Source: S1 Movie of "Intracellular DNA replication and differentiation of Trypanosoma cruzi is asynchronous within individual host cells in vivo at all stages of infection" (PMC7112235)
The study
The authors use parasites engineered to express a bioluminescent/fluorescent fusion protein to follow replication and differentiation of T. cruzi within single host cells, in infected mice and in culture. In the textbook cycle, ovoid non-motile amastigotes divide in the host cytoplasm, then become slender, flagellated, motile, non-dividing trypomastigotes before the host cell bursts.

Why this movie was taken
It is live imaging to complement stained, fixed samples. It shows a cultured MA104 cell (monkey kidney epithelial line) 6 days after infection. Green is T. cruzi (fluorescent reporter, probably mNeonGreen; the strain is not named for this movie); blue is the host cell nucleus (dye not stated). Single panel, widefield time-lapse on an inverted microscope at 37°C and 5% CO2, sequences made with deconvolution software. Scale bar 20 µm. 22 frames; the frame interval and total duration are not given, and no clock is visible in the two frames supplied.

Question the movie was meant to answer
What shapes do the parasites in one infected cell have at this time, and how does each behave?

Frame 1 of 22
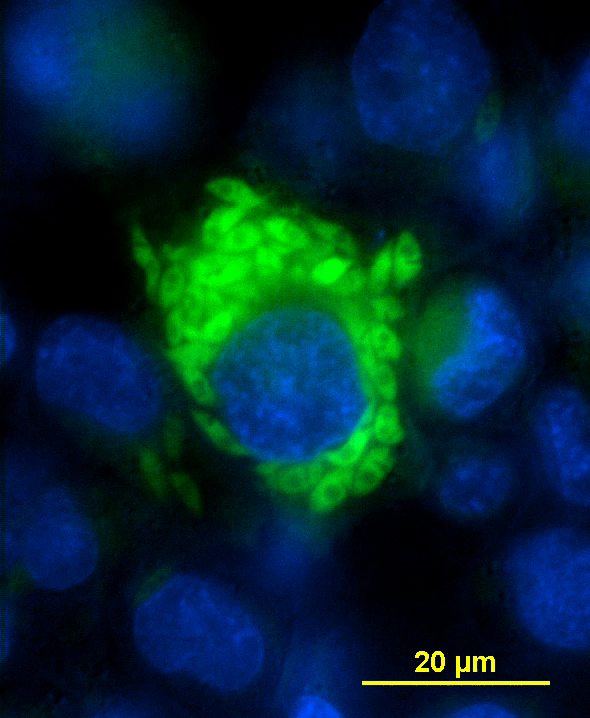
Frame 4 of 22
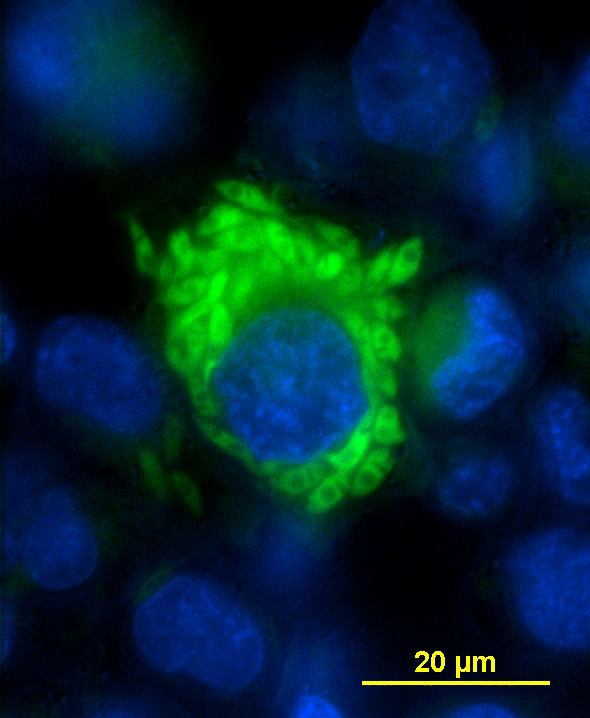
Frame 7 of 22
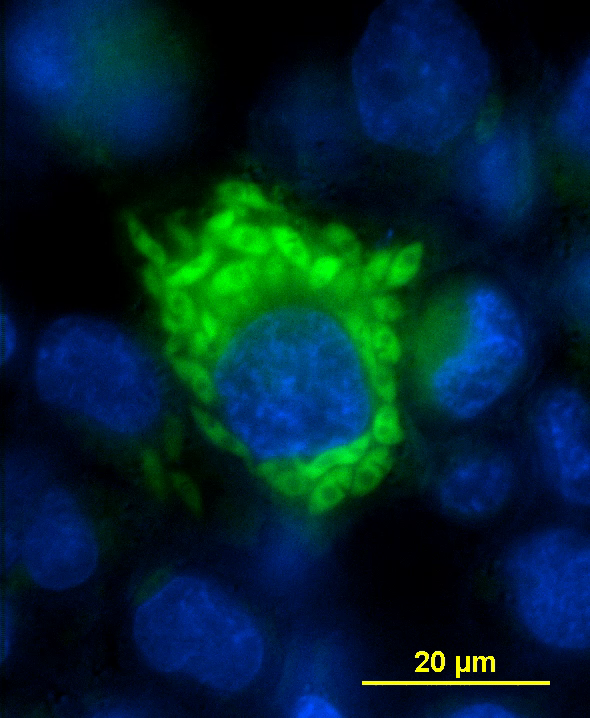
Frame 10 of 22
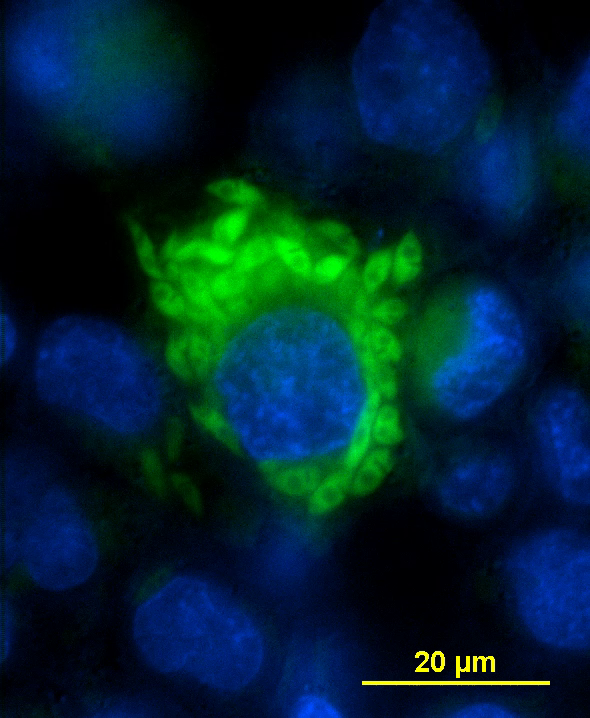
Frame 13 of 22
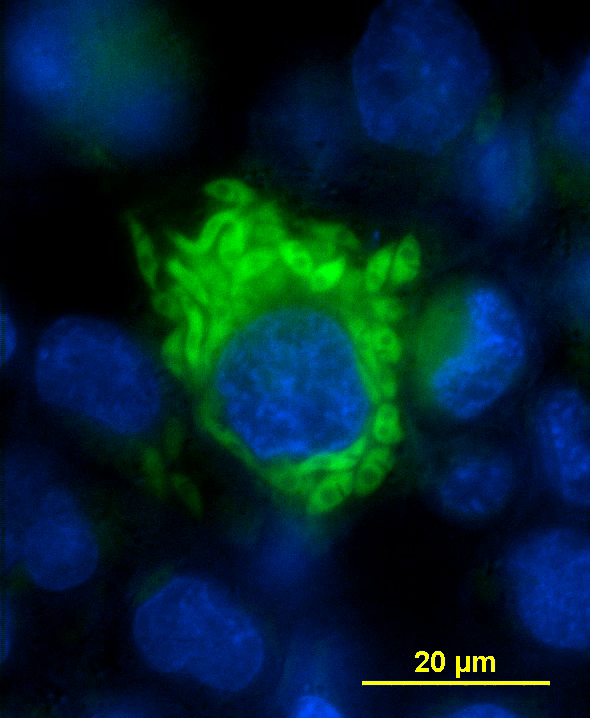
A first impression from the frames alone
Active and quiet parasites occupy different territories of one host cytoplasm. Seen: bodies on one upper flank rearrange in nearly every frame, while ovoids on the other flank keep their order and place; the nuclear-corner parasite is an exception. Inference: sister lineages may differentiate together locally, separate invasions may differ in age, the host cytoplasm may offer different niches, or motile cells may collect where space allows. Random asynchrony would not by itself predict spatial clustering.

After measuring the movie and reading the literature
Moving and still parasites cluster within infected cells
In one filmed host cell, and less clearly in a second, writhing Trypanosoma cruzi crowd one side of the nucleus while rounded ones on another side hardly move, but neighbours seem to be pushed about and the border leaks, so this does not show that parasites mature in separate territories.

What is missing comes first: no lineage mark, host membrane label, stage marker, 3D stack or unselected set of cells is available, so the cause of the pattern cannot be tested.

Trypanosoma cruzi multiplies in host cytoplasm as ovoid amastigotes and later becomes slender, swimming trypomastigotes. The first reader saw active parasites on one side of a cell and quiet ones on the other.

In that cell the pattern is real. The stage does not drift and focus is roughly steady. With bodies picked automatically, 6 of 7 on the right flank are still, 0 of 9 in the upper left and 5 of 12 elsewhere. Nearest neighbours share their state in 22 of 28 cases (p 0.009), and similarity reaches about 10 um. Image correlation over ten frames agrees (0.82-0.91 against 0.01-0.26), and brightness and contrast do not explain it.

The second movie repeats it more weakly. A row of left ovoids hardly moves while coiling forms fill the upper right, but the neighbour test is 15 of 21 (p 0.10) or 19 of 24 (p 0.02), depending on starting frame, similarity ends at about 5 um, and two or three of six picks in the active arc score still. Parasites disturb one another, so these p values are optimistic.

"Territories" overstates this. In the first cell near-still bodies sit in or beside the active arc, and a slender parasite moves beside still ovoids and along the inside of the quiet flank. In the second, ovoids at lower right shift by about two micrometres, at least one with its appearance kept. I infer pushing; that is untested. A movement map is not a differentiation map.

The simplest account is asynchronous differentiation, which the paper already claims with these movies, plus a few swimmers stirring the cytoplasm open to them. Against it, brightness as a rough measure of crowding does not predict activity. Local lineage synchrony, separate invasions and overlapping cells remain open; hidden motion out of focus is unlikely in the second movie but not excluded in the first.

S5 Fig shows the layout in stills without describing it. Fig 7 shows single amastigotes scattered among trypomastigotes, and Figs 4 and 6 show mixed replication states, against segregation as a rule. Papers opened cover mixed growth states, intracellular motility and intermediates, not spatial arrangement. What is left as new is a modest measurement in two selected cells. Two-colour lineages, a membrane marker and 3D tracking across many cells would decide.

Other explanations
1. Local lineage or shared local signal (about 17%). For: short-range clustering in both cells; daughters of non-motile parents start as neighbours. Against: no lineage record; slender forms move several micrometres, erasing origin; S2 clustering does not pass 5.3 um; EdU-positive parasites look interspersed in Figs 4 and 6.

2. Separate invasions of different age, or still ovoids in an overlapping cell (about 14%). For: no membrane marker; S2 still row is dimmer than the active arc (69 versus 118). Against: rows abut the same nucleus; the stated in vitro ratio is 5:1 host cell:parasite, if these films used it.

3. Host cytoplasm niche (about 5%). Nothing but the host nucleus is imaged; the quiet side differs between the cells.

4. Focal-plane artefact (about 4%). In S2 blurred flicker is 0.005-0.008 on the still flank, like the still neighbour cell (0.004-0.008), against 0.06-0.17 in the active arc. In the main movie the ranges overlap (0.008-0.039 versus 0.030-0.094), so hidden activity there is not excluded.

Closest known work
Nearest: PMC7112235 (source, opened): same two cells, same mixed forms, asynchrony claimed. Left as new: only a measurement that movement is patchy over one to two parasite lengths in these two cells.

PMC5906098 (opened, passages): time-lapse of non-dividing beside dividing amastigotes in one cell; dormant ones may convert in concert with others. No motility map in passages read.

PMC8262949 (opened, passages): live films of cells with highly motile trypomastigotes before exit. No active versus quiet regions in passages read.

PMC10128032 (opened, passages): amastigote flagellum beats, so still ovoids need not be inert. Different scale.

PMC11510640 (opened, passages): leaf-shaped and epimastigote-like intermediates, imaged by expansion microscopy. No spatial pattern in passages read.

PMC13228002 (opened, passages): differentiation and exit. No spatial pattern in passages read.

PMC8729778 (not opened, abstract opening only): differentiating T. cruzi imaged in a host cell.

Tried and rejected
Drift, bleaching, saturation, repeated frames: measured and rejected.
Brightness or contrast bias: no correlation in either cell.
15-degree sector autocorrelation: sectors are smaller than a parasite and inflate clustering; replaced by patches and automatically picked bodies.
Hand-picked templates: zone choice was mine, so repeated with automatic picks; this held in the main movie and weakened S2.
Hidden activity behind the still flank: low in S2, not excluded in the main movie.
Cell edge from faint haze: not reliable enough to prove one shared cytoplasm.
Speeds: frame interval not given.

